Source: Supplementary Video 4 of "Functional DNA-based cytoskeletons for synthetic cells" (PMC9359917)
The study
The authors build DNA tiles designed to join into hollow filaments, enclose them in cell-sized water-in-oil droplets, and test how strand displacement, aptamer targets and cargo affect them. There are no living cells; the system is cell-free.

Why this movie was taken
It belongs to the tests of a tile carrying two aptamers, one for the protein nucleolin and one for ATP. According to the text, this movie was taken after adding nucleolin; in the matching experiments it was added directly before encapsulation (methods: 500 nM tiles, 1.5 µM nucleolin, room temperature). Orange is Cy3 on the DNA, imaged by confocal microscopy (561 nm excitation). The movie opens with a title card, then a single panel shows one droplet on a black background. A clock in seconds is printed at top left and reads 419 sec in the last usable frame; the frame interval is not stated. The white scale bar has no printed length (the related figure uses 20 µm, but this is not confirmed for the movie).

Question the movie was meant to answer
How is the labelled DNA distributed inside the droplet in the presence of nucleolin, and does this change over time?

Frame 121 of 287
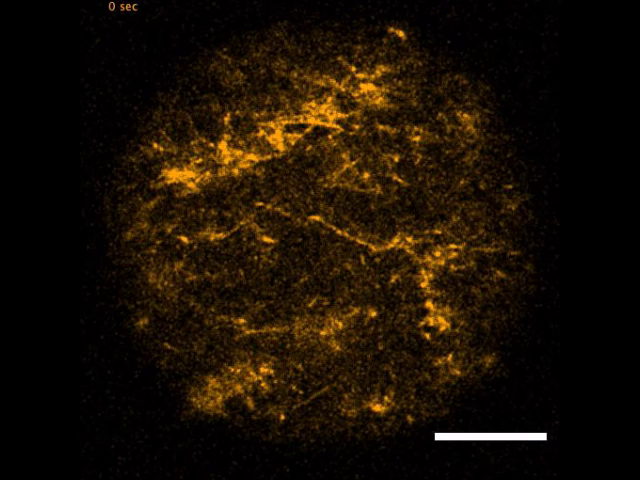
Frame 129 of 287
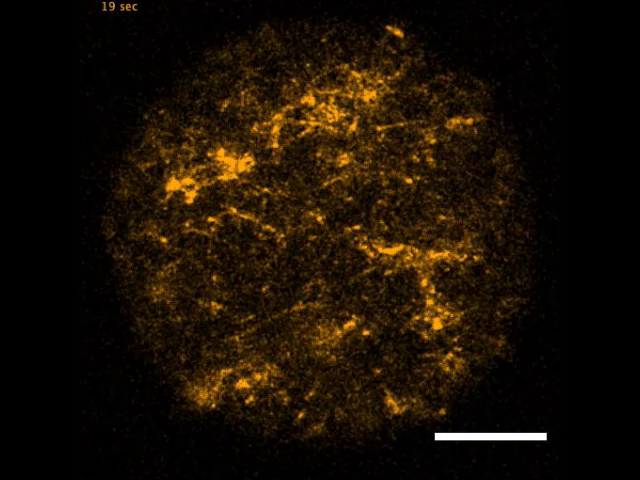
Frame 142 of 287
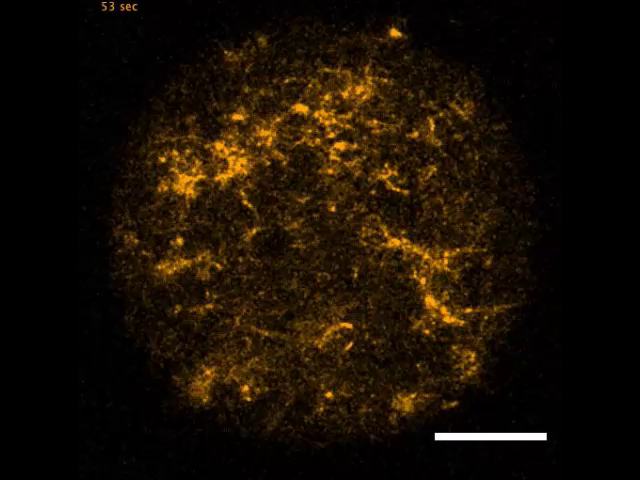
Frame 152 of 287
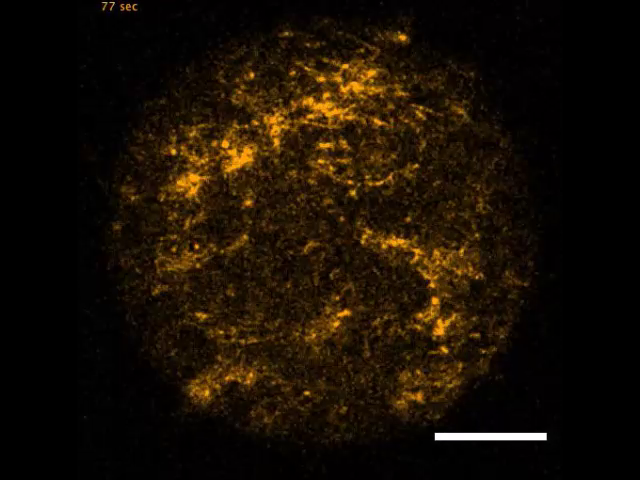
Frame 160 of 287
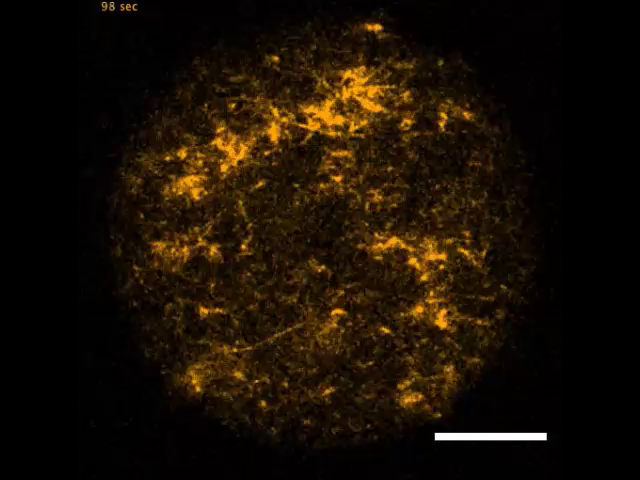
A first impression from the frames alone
Two edge-bound DNA patches move along the interface, reverse, and later separate from each other. Frames: the first edge patch drifts one way along the boundary from 0 to about 150 s, comes back by about 294 s, then moves in the first direction again by 419 s. From about 252 to 294 s the second patch shifts in the same sense by a similar amount, while the left-hand clumps, upper mass and central bundle hardly turn. From 336 to 419 s the first patch reverses but the second stays or creeps on, so the arc between them widens (roughly 29 to 39 degrees, read by eye from the contact sheets). Inference: the shared step could be flow in the surfactant layer or rotation of a shell. The later separation cannot be rigid droplet rotation, so the DNA probably sits on a laterally fluid interface and is not anchored to the interior network. The background does not mention this interface-bound population. Caveat: a patch may leave the plane and be replaced by another.

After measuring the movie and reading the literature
DNA patches wander along a droplet's edge
In one oil-enclosed water droplet, two clumps of DNA filaments lying against the inner edge slide several micrometres back and forth, no faster than thermal motion would allow; one of the two moves with DNA just beneath it and the other shows no such link.

A single droplet of DNA filaments, assembled with nucleolin, holds bright clumps against its inner edge. The first reader saw two move along the edge, reverse, and part. Tracking every frame confirms this for both. The outline is steady to about two pixels. The first patch goes from 69 to 82 degrees by 151 s, reaches 84 at 252 s, returns to 76 by 293 s, and goes out again to 83. The second goes from 50 to 57 and then back to 45. Both tracks are continuous and visible by eye.

Two details change. The shared step is unequal, -7.7 against -4.7 degrees, and the second patch began returning earlier. The separation is not a late event: the gap had already shrunk from 32 to 23 degrees near 179 s before widening to 38.

Solid rotation of the droplet cannot explain this. A common flow is weakly supported: increments of the two patches are not significantly correlated, and the shared step, picked afterwards, is borderline (p = 0.048). The claim that edge DNA is not anchored inside is half right. With non-overlapping steps, two of five patches follow nearby interior texture. Only the second patch is convincing (r = 0.93 at one depth, none of nine wrong places as high), and even its link reverses deeper in. A neighbouring clump visibly accompanies it. The first patch shows no significant match, though a link outside the plane would be missed.

The simplest account is thermal sliding. Apparent diffusion, 0.03-0.06 um2/s in five of five tracks, is no faster than expected for objects several micrometres wide in water. Persistence over about 10 s in the two patches goes against ideal diffusion, and may partly reflect smoothing. Cause and adhesion are untested: one optical plane cannot tell binding from resting contact, or from an oblique object scanned by slight focus change.

The paper calls the filaments dynamic and does not discuss edge clumps in the passages read, although Fig. 3e shows some after nucleolin. Its AFM figure shows branched bundles without droplets. None of four other movies shows trackable patches, but none contains nucleolin. The nearest paper opened already shows DNA filaments diffusing on lipid membranes through a designed linker. What remains is one anchor-free example at a surfactant said elsewhere to minimise DNA adsorption. Stacks over time with labelled nucleolin would decide it.

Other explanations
1. Rigid rotation of droplet or shell: excluded as sole cause by the changing separation and unequal interior shifts. A few degrees of shared interior wobble do occur.
2. Interfacial or Marangoni flow behind the 252-293 s step: about 12%. For: same direction, and the largest shared 16-frame step is borderline against surrogates (p = 0.048), though picked afterwards; persistence of A and B. Against: of 10 patch pairs only C-E reaches p < 0.05, and it is negative (-0.44, p = 0.04; A-D +0.30, p = 0.07). Not tested with tracers.
3. Different objects crossing the plane, or oblique clumps scanned by focus or tilt: about 13%. For: B, C and F appear during the movie; radius is insensitive to small focus change near the equator. Against: continuous A and B tracks, steady R. Needs stacks.
4. Tracking, compression or stage drift: under 5%; reversals are visible by eye and the outline is steady.
5. All patches sliding free of the interior: contradicted by B. For A, absence of a significant match is not proof of freedom: a filament link outside the plane would be missed.

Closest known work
Nearest: PMC9134502 (passages opened): cholesterol-linked DNA filaments on vesicle or supported bilayers are diffusive, FRAP D = 0.38 um2/s. Same: laterally mobile DNA filaments at a boundary. Different: designed linker, lipid membrane, no nucleolin. Left as new: rim clumps tracked at a PEG-fluorosurfactant wall without a designed anchor, in one droplet.
PMC10367961 (opened): DNA-coated silica gathers at charged Krytox fluorosurfactant with cations, not at neutral PEG surfactant; particles, no lateral tracking in the passages read.
PMC11322001 (opened): peptide fibres at water-oil interfaces; MSD separates probes trapped at the cortex from free ones. Different polymer; probes tracked.
PMC8196065 (opened): DNA nanotubes in similar PFPE-PEG droplets; says the surfactant minimises DNA adsorption. No rim motion in passages read.
PMC8154537 (listed in a check, not opened): cation-dependent attachment of DNA nanostructures to lipid membranes.

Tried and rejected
The first circle fit was pulled inward by interior masses and replaced by an edge-gradient fit. Whole-annulus turning hid local motion, so bands beneath each patch were matched; those windows overlapped, so the test was repeated with non-overlapping steps, permutation and a wrong-place control, which kept B, added a weak D and weakened B's r = 0.86 at the shallowest band to 0.69. A simulation requiring a shared step of at least 7 deg, larger than observed, gave p = 0.02 and was replaced by a persistence-keeping surrogate. Video 2's kymograph was too noisy to track. Two of seven Video 1 circle fits are plainly bad, and its ratios were not used.

